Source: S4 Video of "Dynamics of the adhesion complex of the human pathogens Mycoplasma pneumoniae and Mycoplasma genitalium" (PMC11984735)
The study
Mycoplasma pneumoniae is a small wall-less bacterium that attaches to surfaces and glides over them using a surface adhesion complex made of the proteins P1 and P40/P90. The authors study how this complex works using protein structures, adhesin mutants and antibodies against different parts of the adhesins.

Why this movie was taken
It is one of a set in which different antibodies are added to living cells during filming. Here it is a mouse polyclonal antiserum raised against the whole ectodomain of P40/P90. M. pneumoniae (strain M129 in the methods) was grown in chamber slides and filmed at 37 °C in SP4 medium with 3% gelatin on an inverted microscope. The view is a single greyscale transmitted-light panel, probably phase contrast, with no fluorescent marker. Images were taken every 0.5 s and are shown at 20 frames per second. One or more blank frames early in the movie mark when the serum was added (after about 50 s according to the methods). No clock or scale bar is visible in the frames supplied; the exact time span of the file is unsure.

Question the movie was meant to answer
Does adding this antiserum affect the movement or surface attachment of the cells, and if so, how and when?

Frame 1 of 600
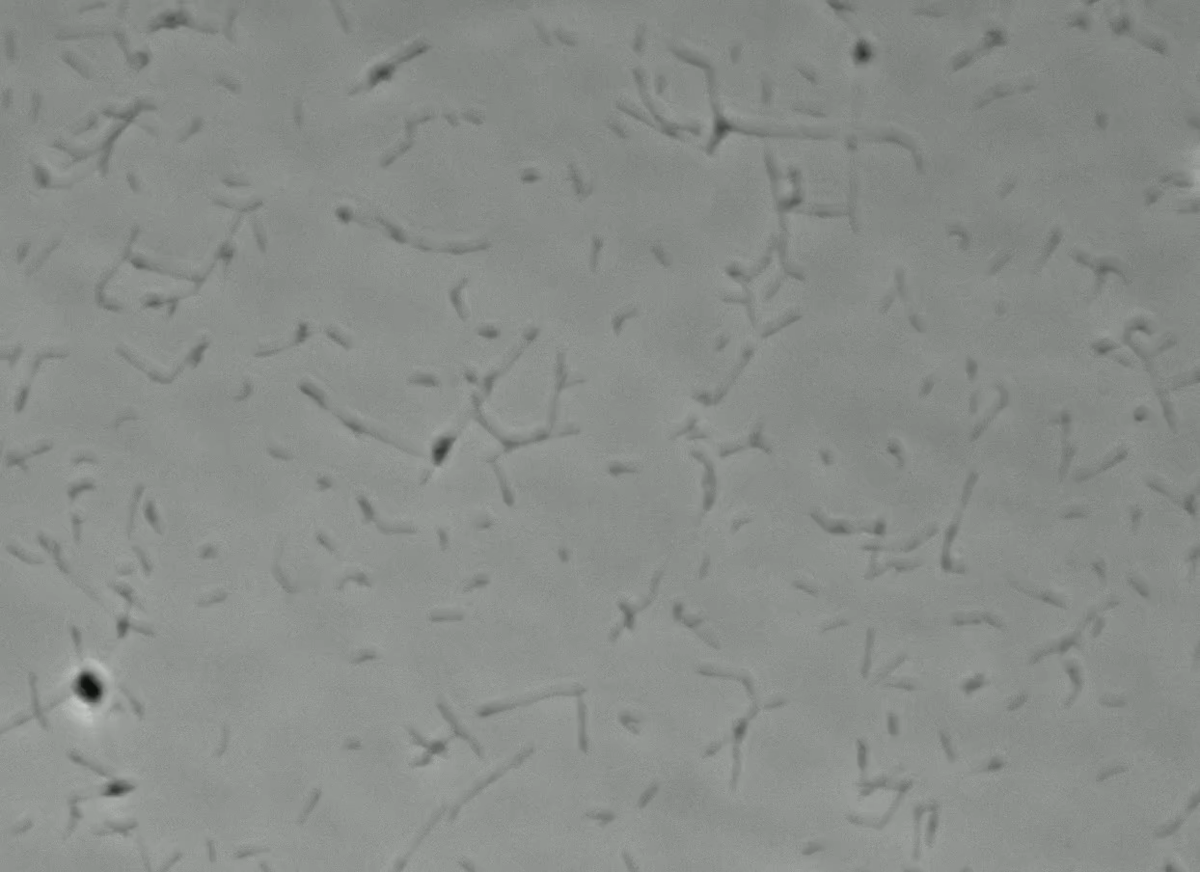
Mycoplasma pneumoniae cells are lying attached across the chamber floor before any antiserum has been added. Each is a wall-less bacterium whose shape depends on an internal cytoskeleton, and from other work one pole carries a tapered attachment organelle studded with P1 and P40/P90. This complex binds sialylated glycans through a site in P40/P90 (PMC7560827), here probably on serum glycoproteins coating the surface. Gliding, with the organelle leading, is thought to require repeated binding, pulling and release, probably driven by movements of the organelle's internal core.

The antiserum should contain antibodies to many sites on the P40/P90 ectodomain. They could block glycan binding and detach cells, lock the complex so that cells stall while attached, crosslink neighbours, or bind without functional effect.

At this baseline, most cells are single short rods pointing in many directions, as expected of a population spread on the surface; slight defocus makes them look broader than they are. Others form bent or branching chains, probably cells touching or incompletely separated after division. The compact, dense body with a bright phase halo is probably a thicker cell clump, though debris is possible. The poles carrying the organelle cannot be reliably identified at this resolution, and one frame cannot show which cells are gliding.

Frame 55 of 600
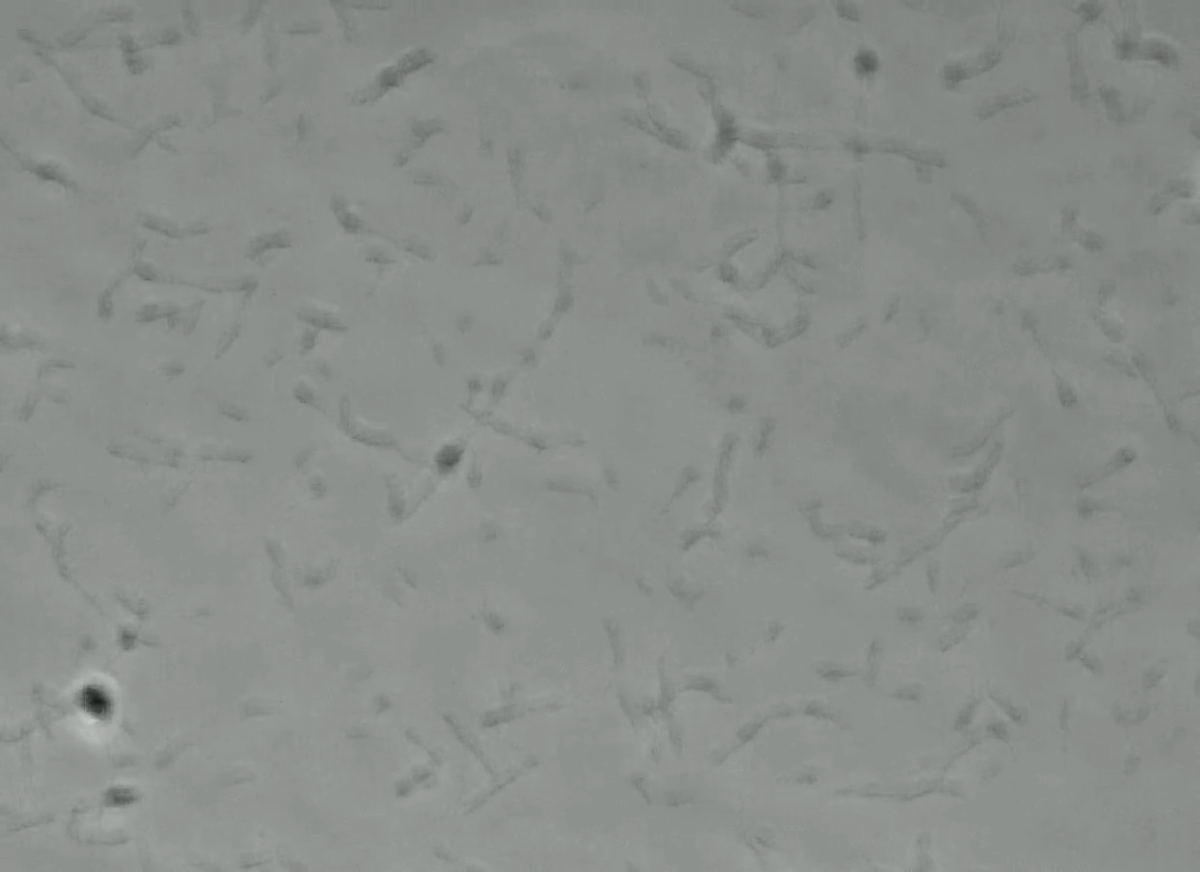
About half of the single M. pneumoniae cells are gliding while attached, so the adhesion complexes are still binding and letting go. Rods that can be followed in sharp stretches either move, at roughly a third of a cell length per second, or hold nearly still, while the branched chains and dense clumps keep nearly fixed positions. This argues against flow carrying the cells. The chains are probably held by many adhesion sites pulling in different directions, but they are not static: near the central clump, a side branch disappears and a new tail forms on the opposite side, probably as gliding cells leave and join.

Fine strands link the dense, bright-haloed body to neighbouring cells, which favours a cell clump over debris.

The current blur is defocus, not detachment: the main chains and clumps are still in place, and many rods remain visible. No blank frame has yet marked the serum addition, so this mixture of gliding and resting cells is the baseline against which any antibody effect must be judged.

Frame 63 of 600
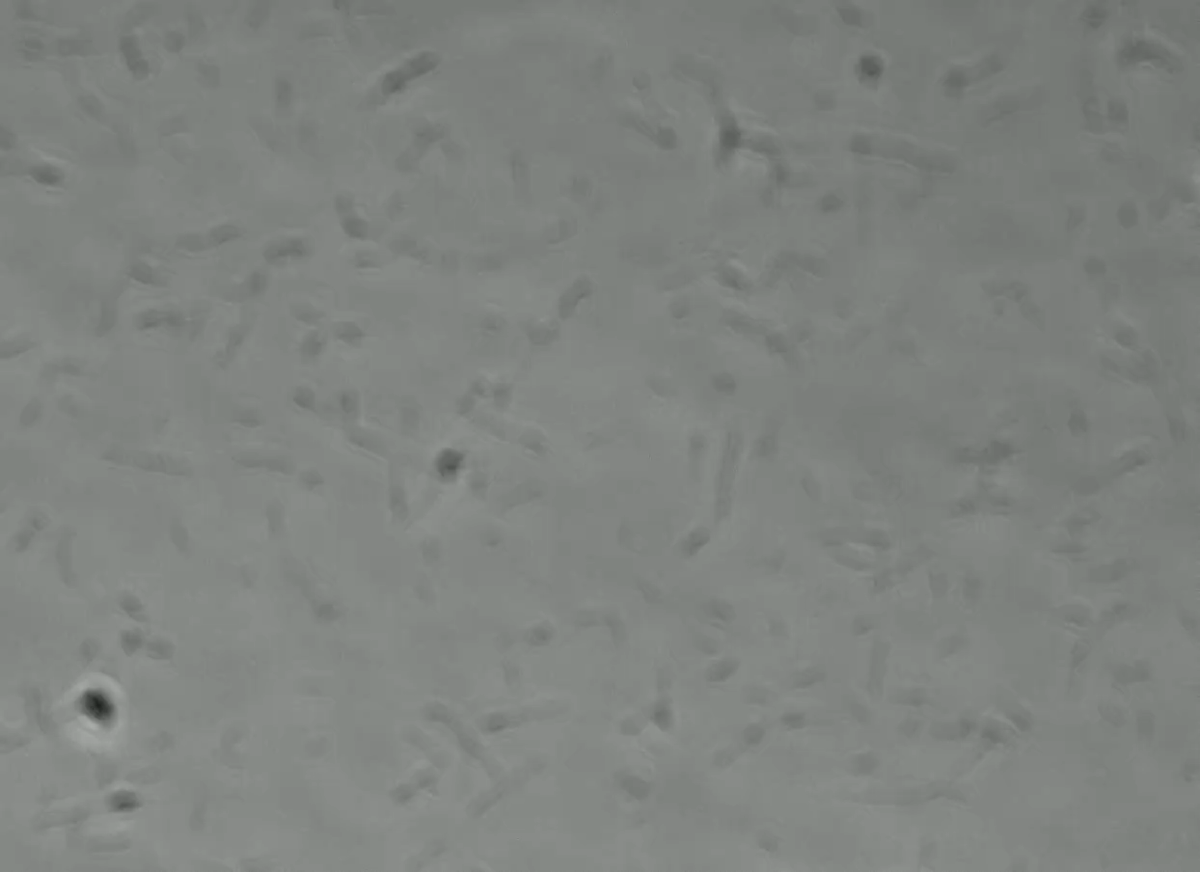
The antiserum is added in this interval, and the M. pneumoniae population stays attached through it. At about 29 s (nominal timing) the view flares and goes blank for roughly 2.5 s, the stated mark of the addition, and then returns dimmer and defocused, as expected when the chamber is handled and the liquid surface disturbed. This is earlier than the 50 s given in the methods, so either that figure is approximate or the frames are further apart than 0.5 s.

The central clump, the branched chain above it and the dense-bodied clump all keep their places, so the fluid disturbance did not tear these multicellular attachments loose. Single rods in sharp focus just before the blank were still changing position and regrouping, particularly around the small cluster to one side of the central clump, so gliding continued up to the addition.

Rods now look broader and fainter, and thin links are lost, because of defocus; this is not evidence of swelling or detachment. Antibodies may only just be reaching exposed P40/P90 and would need time to diffuse and bind. Neither inhibition nor its absence can yet be judged.

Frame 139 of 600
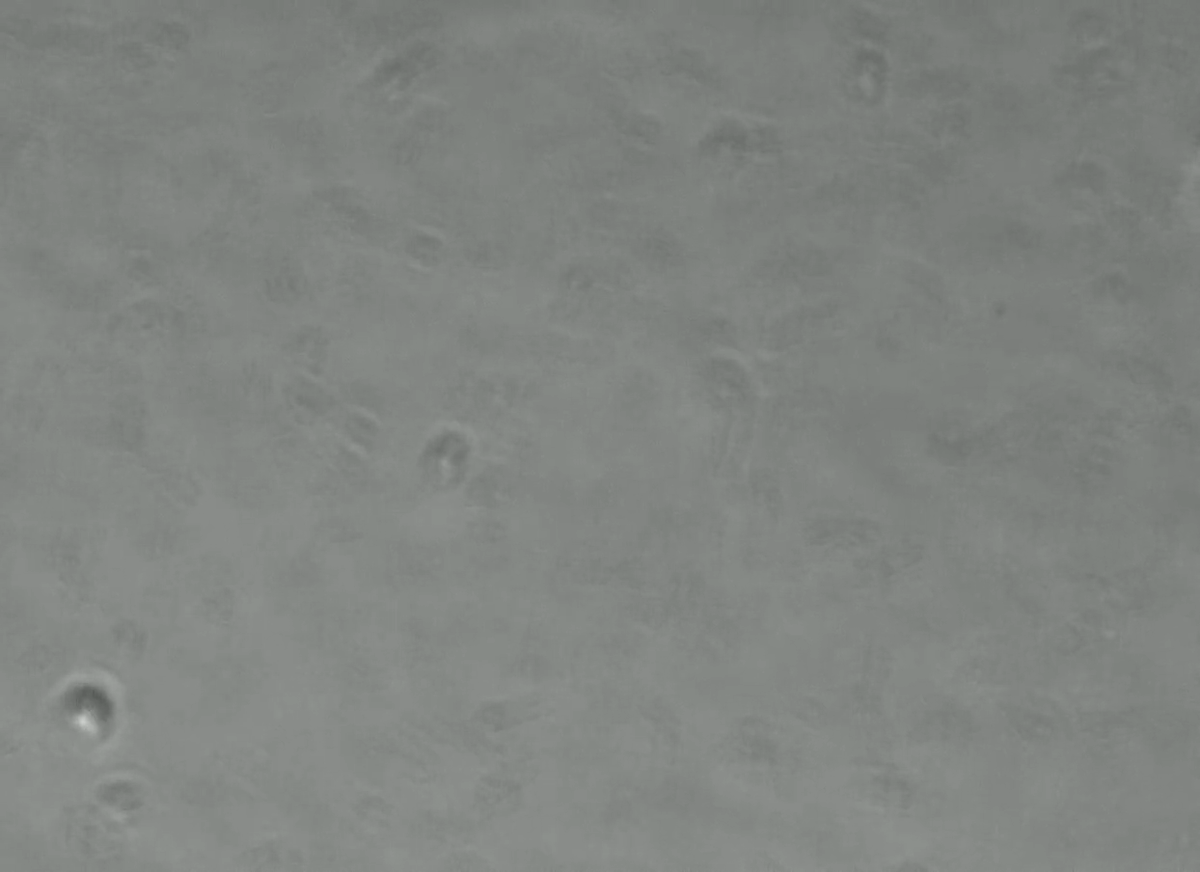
M. pneumoniae kept gliding through the first half-minute after serum addition, so P1–P40/P90 complexes were still cycling between binding and release, with no sign of a population-wide stall or release. When focus returned after the previous frame, rods were as numerous as before, confirming that their fading had been optical. In the sharp views about 60% of the rods that could be followed were moving, at about the same speed as before serum, while the main clumps stayed put.

The small node beside the dense-bodied clump lost its radiating arms, and the central clump lost its tail, probably as cells glided away. These contacts are therefore reversible, and there is no sign yet of antibody crosslinking cells into stable aggregates. One short, dark rod left of the central clump does come to rest about 7 s after the addition and stays there in every later sharp view. Antibody locking could do this, but many cells were already resting before serum.

The current frame is so defocused that only the thick clumps remain distinct, so single-cell attachment cannot be judged. About 40 s after addition (nominal timing), any action of the serum is not immediate.

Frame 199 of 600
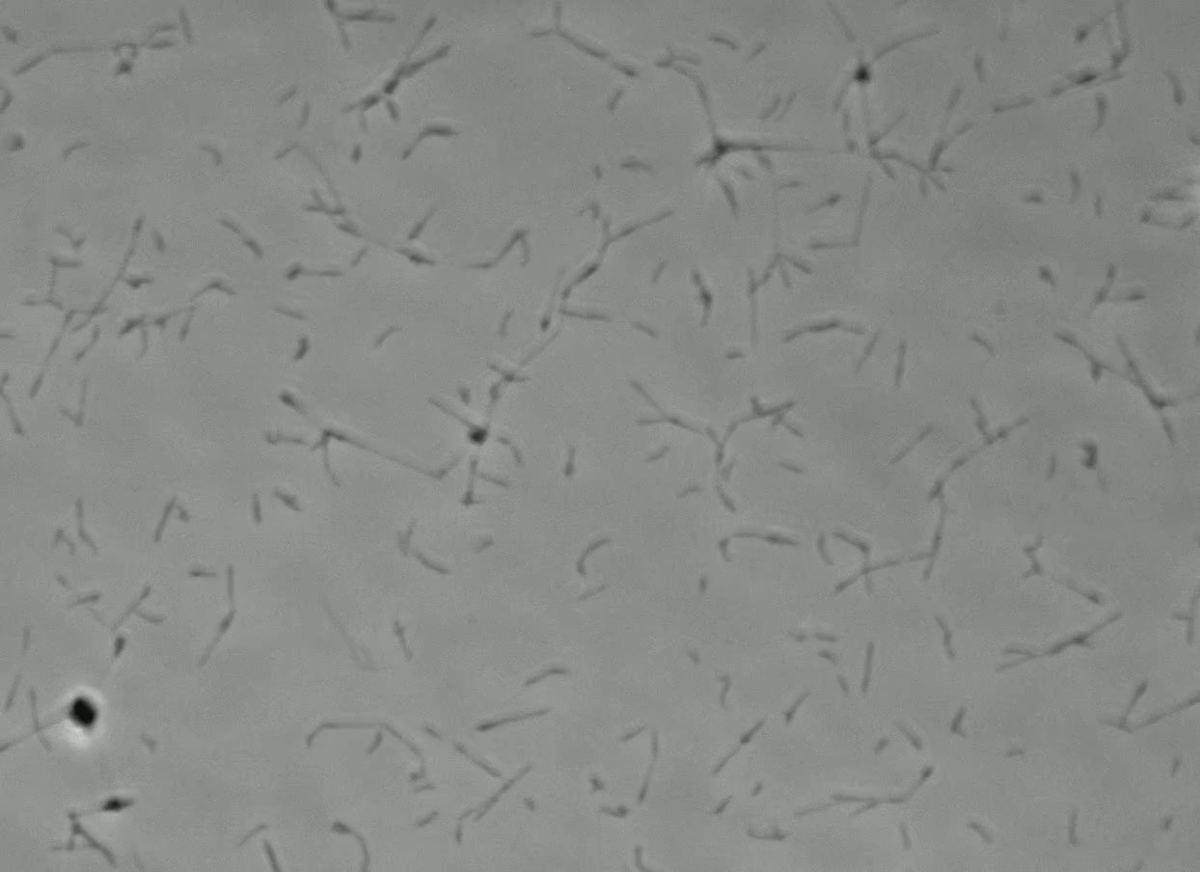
M. pneumoniae cells are still attached and many are still gliding, so P1–P40/P90 complexes continue to bind and release about 70 s after serum addition (nominal timing). Once focus returns, the surface is again densely populated, with the main clumps in place; the disturbances caused no mass detachment. Between the central clump and the dense-bodied clump, many free rods then take new positions and headings over successive 5 s intervals, while one short rod and a long bent chain there barely move. Those slower cells could be held by several adhesion sites or be affected by antibody, and such mixed mobility was already present earlier. Across the sharp views about half of the rods move, at the same speed as before serum.

Contacts keep turning over: right of the central clump a new arm joins the forked group, while a long chain below it that had run unbroken into its neighbours opens a gap. The strand running below the dense-bodied clump is no longer visible, although slight defocus may hide it. Gliding encounters can explain the new arm without antibody crosslinking. Antibodies have so far not blocked enough P40/P90 to stop the population, or their binding is tolerated.

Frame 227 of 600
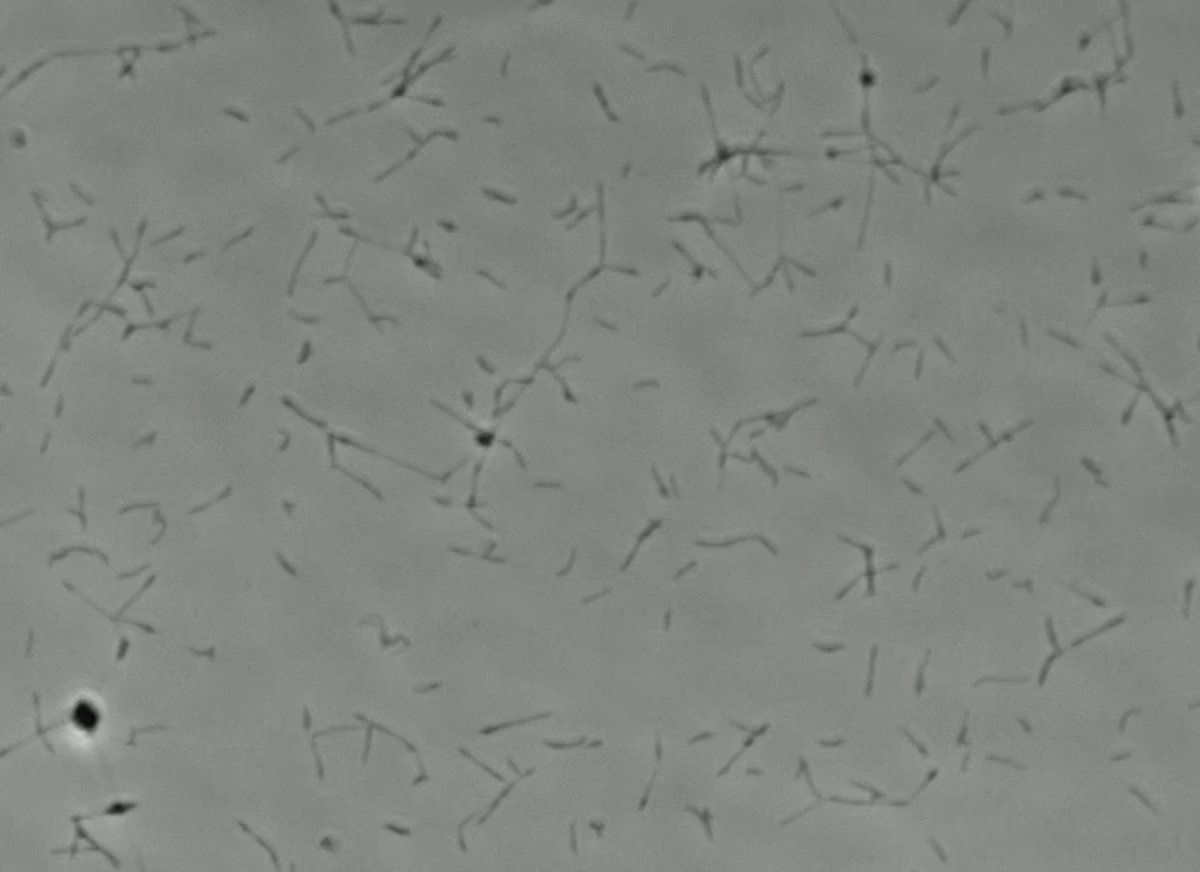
*M. pneumoniae* cells are still attached and gliding, so enough P1–P40/P90 complexes keep binding and releasing to support movement. Before the strongest defocus, the free rods above the dense-bodied clump change position and heading over successive intervals of about 2.5 s (nominal timing). When focus returns, rods are again numerous and differently arranged, while the main clumps hold their places, so the brief disappearance was optical rather than detachment.

Contacts remain reversible. The arm that had joined the forked group right of the central clump separates within about 3 s, and the fork later loses its lower tail, probably as cells glided off. The arched chain beside the dense-bodied clump stays anchored but changes its side branches. This turnover weakens the case for extensive antibody crosslinking. The strand below the dense body reappears with sharper focus, so its earlier loss was probably defocus.

No population-wide antiserum effect is visible: the share of rods in motion and their speed match those before serum. Partial blockade too weak to slow gliding cannot be excluded.

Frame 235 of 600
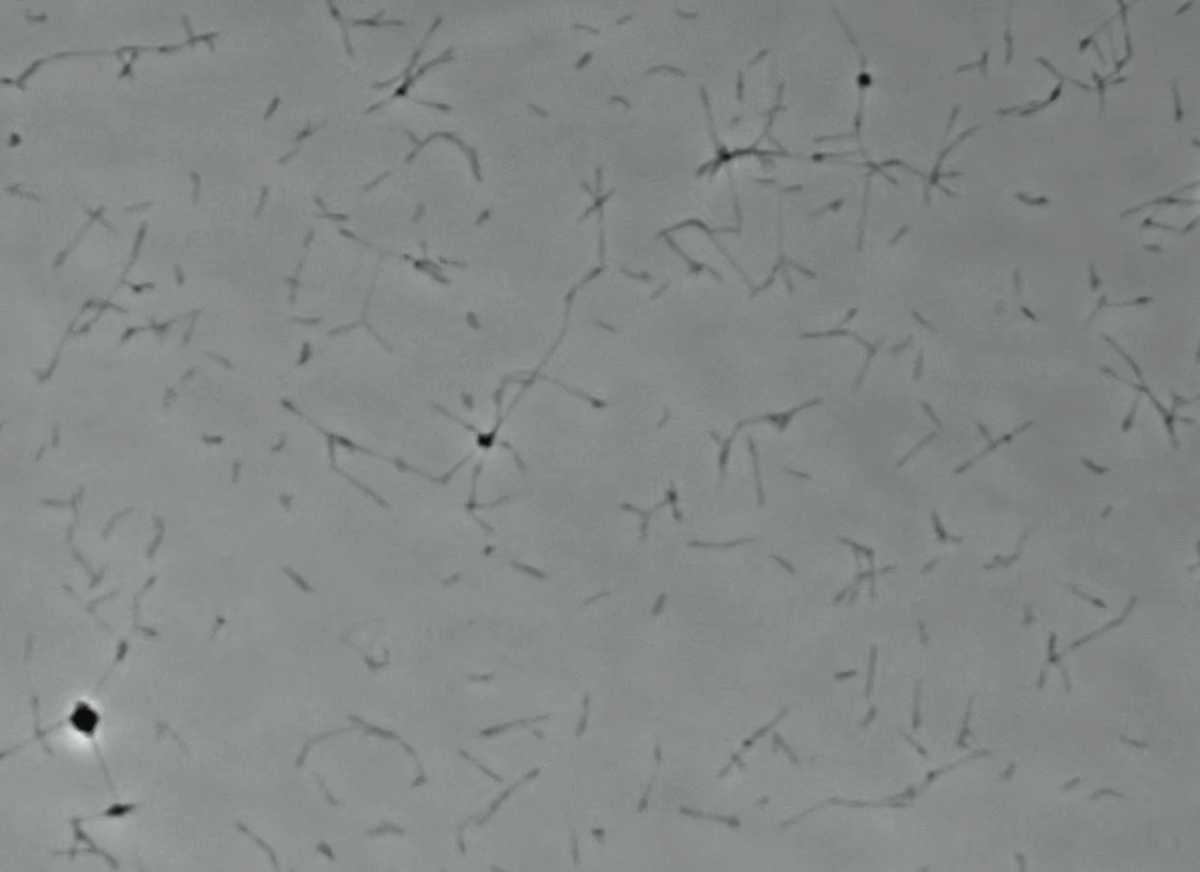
*M. pneumoniae* cells are still gliding on the surface about 4 s later (nominal timing), so their adhesion complexes keep cycling. Below the clump at the upper right, one free rod advances steadily and curves as it goes, which fits movement led by one pole better than drift. Nearby, beside the forked group, a short rod meets a longer bent one within about 1.5 s, and the pair then straightens into one line and stays joined. Gliding can explain that meeting. Their staying together could be simple contact or early antibody crosslinking, and one pair cannot decide between them.

The same area also holds slow cells: the Y-shaped group and the crossed rods below it barely shift, as expected if several attachment sites resist one another. Elsewhere contacts keep rearranging. The arched chain loses side branches, the fork above the central clump becomes a star, and a chain near the lower edge gains length. Strands at the dense-bodied clump look clearer partly through sharper focus.

There is still no population-wide stall or detachment, nor a measurable loss of gliding speed.

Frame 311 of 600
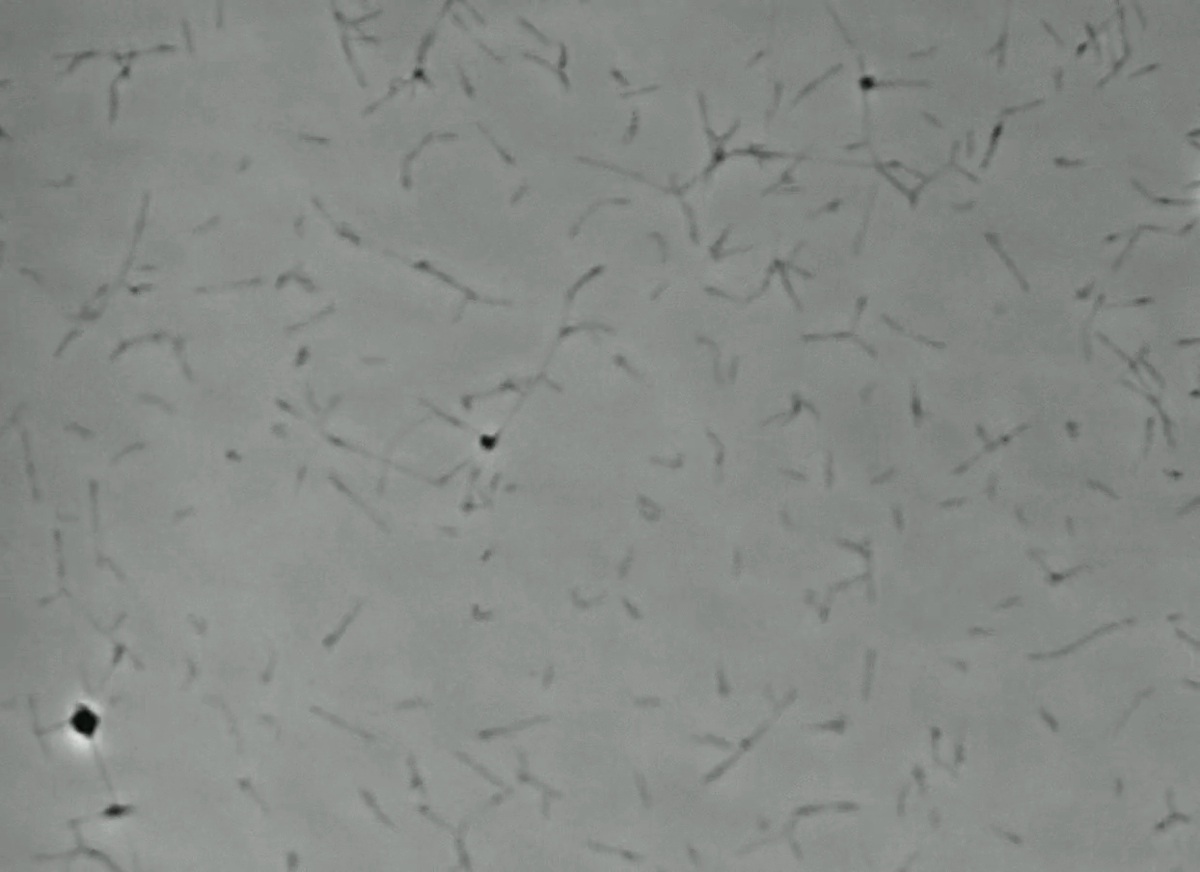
*M. pneumoniae* cells keep gliding across another 38 s (nominal timing), to about two minutes after serum addition, so P1–P40/P90 complexes still bind and release. Free rods are rearranged in every sharp view, and after a defocused spell the surface is densely populated again, with the main clumps in place.

Multicellular groups lose and gain members. The long chain near the lower edge comes apart, the star above the central clump disperses, and the clump's lower tail breaks into separate short cells. Meanwhile the clump at the upper right gains a long extension, and the small dark body at the top gains an arm. This two-way exchange argues against stable antibody crosslinking or a progressive loss of contacts.

One short rod left of the central clump stays almost fixed throughout while neighbours come and go, so stalling is cell-specific here. Two minutes of exposure has neither stopped nor detached the population. Within the sharp stretches about half of the rods still move, and they move as fast as before serum, so any slowing must be small.

